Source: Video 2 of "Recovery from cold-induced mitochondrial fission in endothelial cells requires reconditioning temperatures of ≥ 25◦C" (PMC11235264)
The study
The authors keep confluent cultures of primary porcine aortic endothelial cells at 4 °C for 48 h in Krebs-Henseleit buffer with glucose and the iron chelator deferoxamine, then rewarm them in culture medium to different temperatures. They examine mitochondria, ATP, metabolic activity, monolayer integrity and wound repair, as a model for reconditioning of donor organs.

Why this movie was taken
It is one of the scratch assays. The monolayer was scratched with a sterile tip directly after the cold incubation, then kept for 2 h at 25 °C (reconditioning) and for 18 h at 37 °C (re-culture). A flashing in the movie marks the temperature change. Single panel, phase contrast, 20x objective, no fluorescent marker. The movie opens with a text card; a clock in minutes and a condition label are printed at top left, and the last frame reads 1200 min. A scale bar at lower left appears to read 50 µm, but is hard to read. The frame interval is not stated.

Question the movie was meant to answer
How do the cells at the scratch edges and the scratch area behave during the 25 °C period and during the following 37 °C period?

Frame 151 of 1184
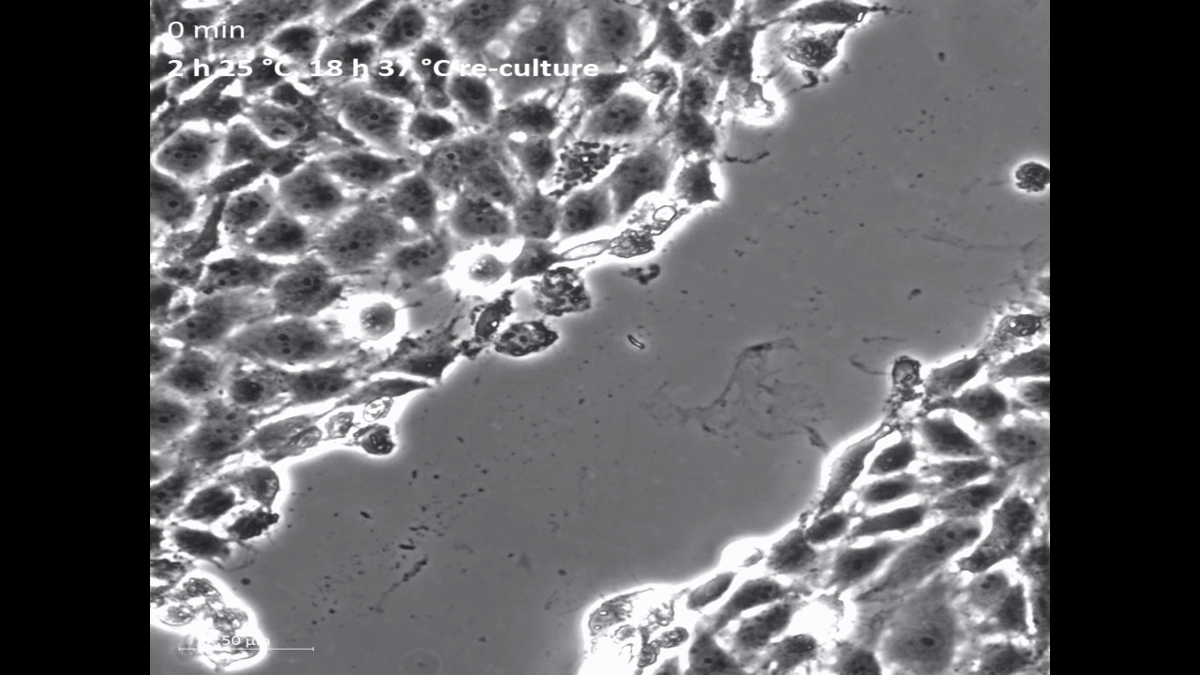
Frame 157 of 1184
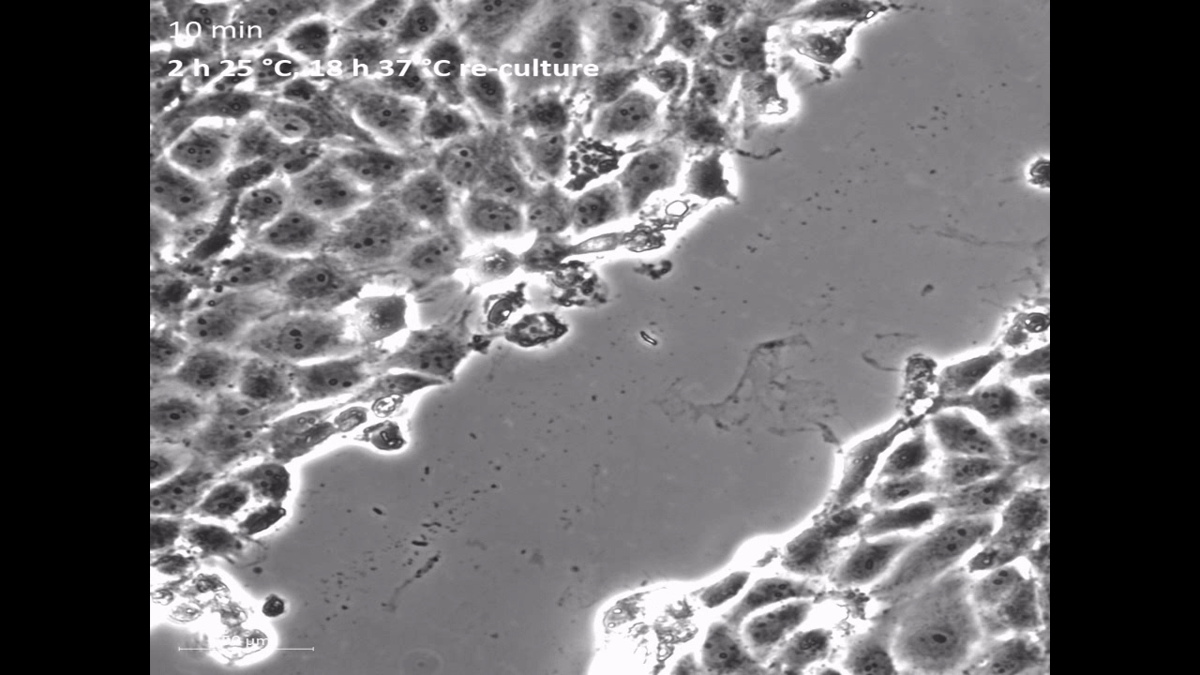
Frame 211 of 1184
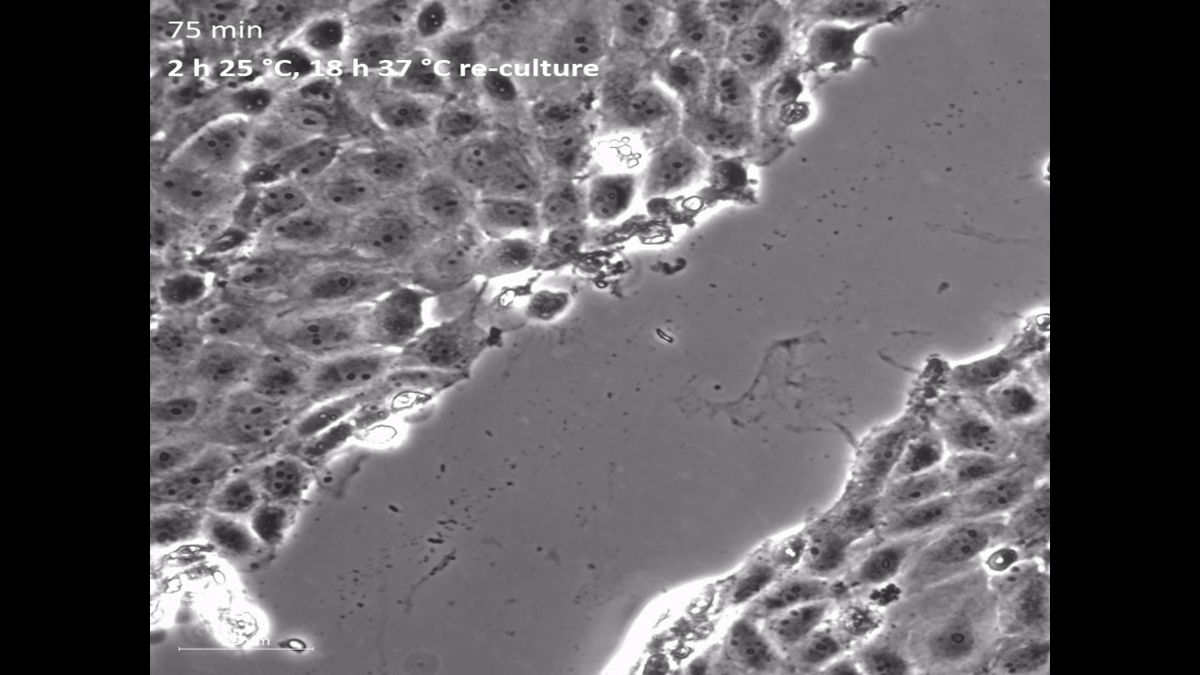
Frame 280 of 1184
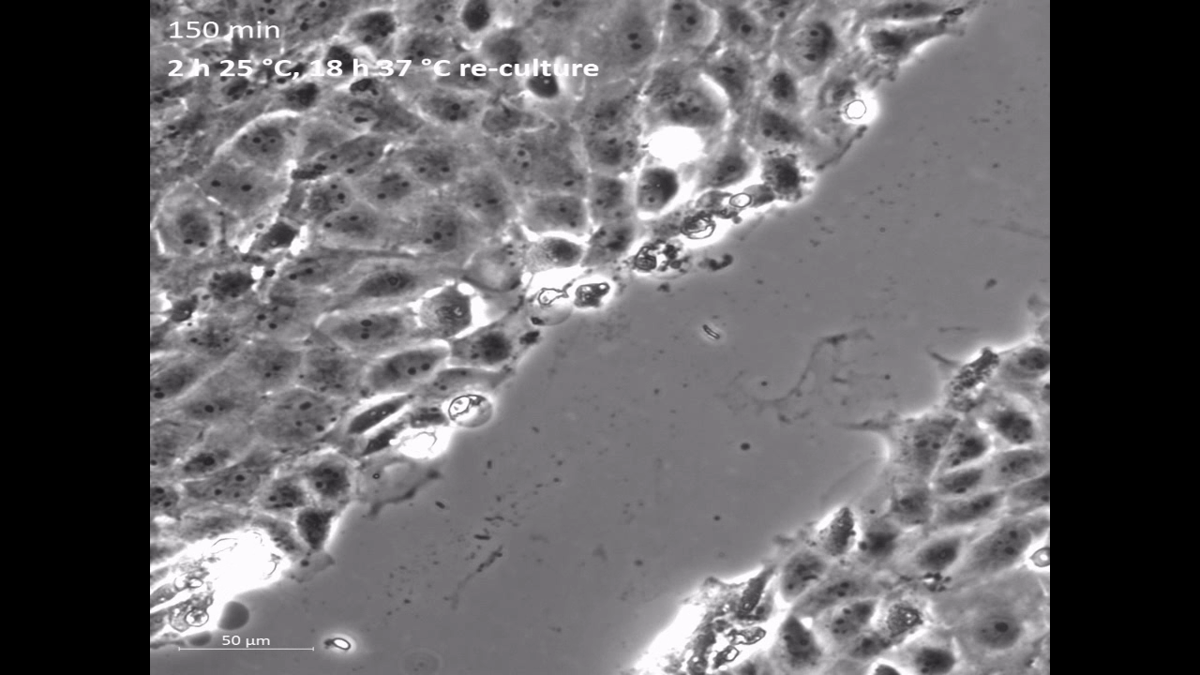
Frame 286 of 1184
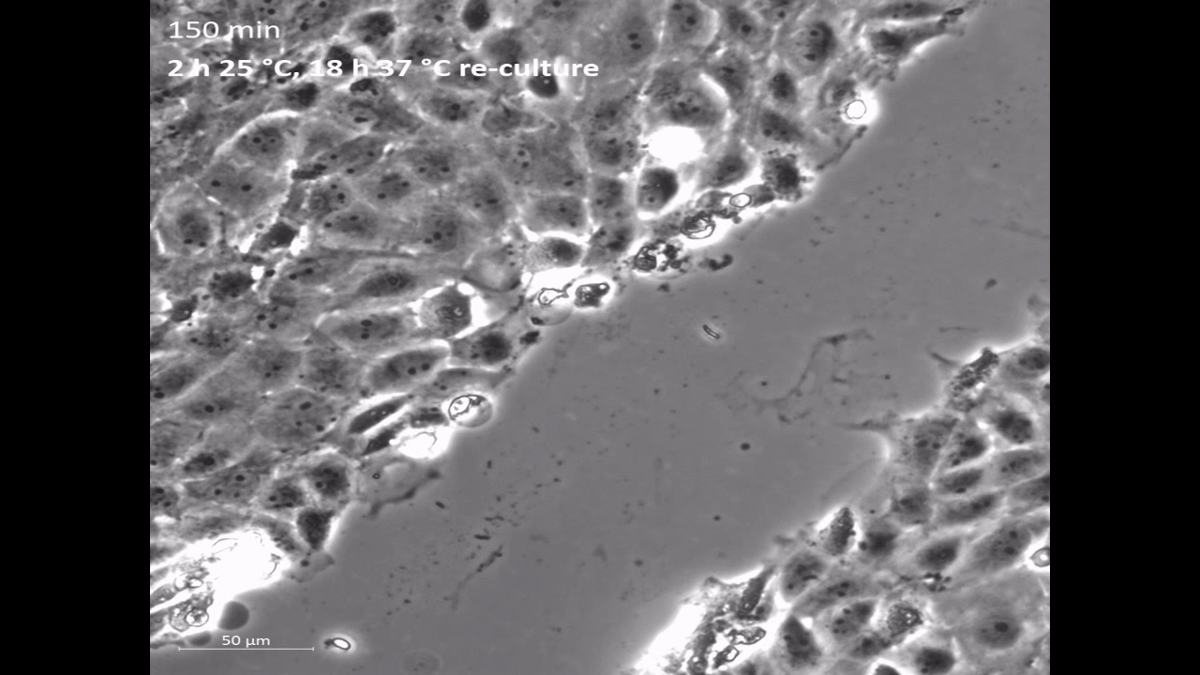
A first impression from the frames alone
Two probable cold-held mitoses stay stalled for 2 h at 25 °C and divide within about 50-70 min of the switch to 37 °C. Both cells are already rounded at 0 min, lack nucleoli and carry bright specks. They stay that way through the 25 °C period. At 145-155 min the specks gather, and by 170-190 min each cell has become two blebbing daughters that later re-spread. Microtubule loss in the cold is established for these cells, and unattached chromosomes are known to block anaphase. That 25 °C restores cell shape but not a working spindle is inference, because time since rewarming differs along with temperature. Cold storage may synchronise a small mitotic cohort, and 48 h of arrest could damage chromosomes.

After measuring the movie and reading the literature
Cells already mid-division after cold divide at 37 °C
In one film, two of two pig blood-vessel cells that came out of two days at 4 °C looking already mid-division showed no visible progress during 2 hours at 25 °C and divided 50-60 minutes after the switch to 37 °C, while in a second film two of two similar cells warmed straight to 37 °C divided about 50-60 minutes after warming began.

What could not be tested comes first. There is no chromosome, tubulin or checkpoint stain, no image before 0 min, no stay at 25 °C beyond 2 h and no logged well temperature. Cause is therefore inference, and slowing at 25 °C cannot be told from a block.

What is seen is solid for few cells. In the first images after 48 h at 4 °C, two cells behind the wound edge are round, lack nucleoli and carry scattered bright specks. During 2 h at 25 °C they flatten a little, but in 2 of 2 no plate forms through 135 min. After the switch the specks of cell A gather at 145-155 min and two bars stand apart at 180 min; cell B shows separated bars at 170 min. Both give two daughters, which re-spread and show nucleoli by 235-240 min. A third bright round object did not divide by 220 min, so shape alone does not identify mitosis. My automated speck measure failed its positive control; the timing is by eye.

The other movie is the control the first reader lacked. With direct warming to 37 °C, 2 of 2 round speckled cells divide at about 50 and 60 min. Time since rewarming alone does not explain the delay, although the cultures were separate. Two later mitoses at 37 °C took about 20-35 min from nucleolar loss to anaphase, so all four cells were slower than these.

The likely reading is that cells stored in mitosis kept that state and needed about an hour near 37 °C to rebuild a spindle. Microtubules are lost in the cold and seen again after rewarming in these cells (PMC8802553), but nobody stained these two. Low ATP and slow metabolism at 25 °C fit equally. An assumed three-fold slowing predicts anaphase sooner after the switch than was seen, yet drift from 135 to 200 min suggests gradual heating, so that argument is weak. Synchronisation of a cohort and chromosome damage are unsupported.

The source paper measures scratch area and bulk proliferation and, in the text read and searched, does not mention mitosis (Figs 4, 5, 6). Cold loss of microtubules and near-arrest of growth at 25 °C are known. What remains new is a small filmed case: four cells, one movie per condition. Labelled chromosomes filmed for 6 h or more at a logged 25 °C would decide: division means slowing, lasting scatter means a block.

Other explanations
1. Ordinary slowing at 25 °C, with slow heating afterwards. For: metabolic activity at 25 °C was 36% of control (abstract), only 2 h watched, 2 cells, drift consistent with gradual heating. Against: no plate by 120-135 min in 2 of 2 cells. About 50%; not excluded, and it would make the finding ordinary.
2. Time since rewarming alone (about 3 h needed). Against: 2 of 2 cells at direct 37 °C divide at about 50-60 min. About 5%; movies were separate cultures, not run in parallel (Methods).
3. Mitosis entered during washing, scratching or setup. For: no image before 0 min. Against: four cells in two movies already condensed in the first images, entry in the cold being unlikely (established knowledge). About 15%.
4. Low ATP rather than spindle loss. ATP rises only from 25 °C upward. Cannot be separated from the spindle explanation.
5. Dying, blebbing cells. Against: separating bars, two re-spread daughters with nucleoli (A and B). Under 3%. One bright round object did not divide.
6. Focus, drift, repeated frames. All present, but both cells can be followed image by image. Under 2%.

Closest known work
Nearest opened: PMC8802553 (opened, keyword passages), same lab and cells: microtubules absent in the cold, present after rewarming at 37 °C, and absent with nocodazole. It gives the cold-spindle premise. Left as new: filmed individual cells completing mitosis after 48 h at 4 °C, and a 25 °C v direct 37 °C comparison (2 v 2 cells).
PMC6076979 (opened, keyword passages): human aortic endothelial cells lose microtubules over time at 4 °C; no mitosis passage found.
PMC3720612 (opened, keyword passages): cells kept 5 days at 25 °C almost stop proliferating, with G1 and G2 arrest; no filmed mitosis in the passages read.
PMC2010025 (abstract only): metaphase arrest by a drug is reversible if released early, lethal after 8 h.
PMC10109492 (abstract only, checks searches): slippage from a long checkpoint arrest, meiotic cells.
Older cold-shock and cell-cycle work (Rieder and Cole) is recalled, was searched for and not found; it is a lead, so prior publication is possible.

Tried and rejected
Speck clustering failed its positive control and is discarded. Other round cells: the third bright round object (no division by 220 min) and dark round cells along the top of the field (no division by 220 min) are not counted. Time alone as the cause was rejected with Video_1. Cold synchronising a mitotic cohort: not supported, only two such cells per field and no pre-storage count. Chromosome damage: not testable; A and B daughters re-spread with nucleoli, but in the direct-37 movie one cell beside the other daughter of C stayed small and dark to 205 min, and I cannot tell whether it is a damaged daughter. No complete mitosis count: whole fields were sampled at intervals of about 25-60 min only.

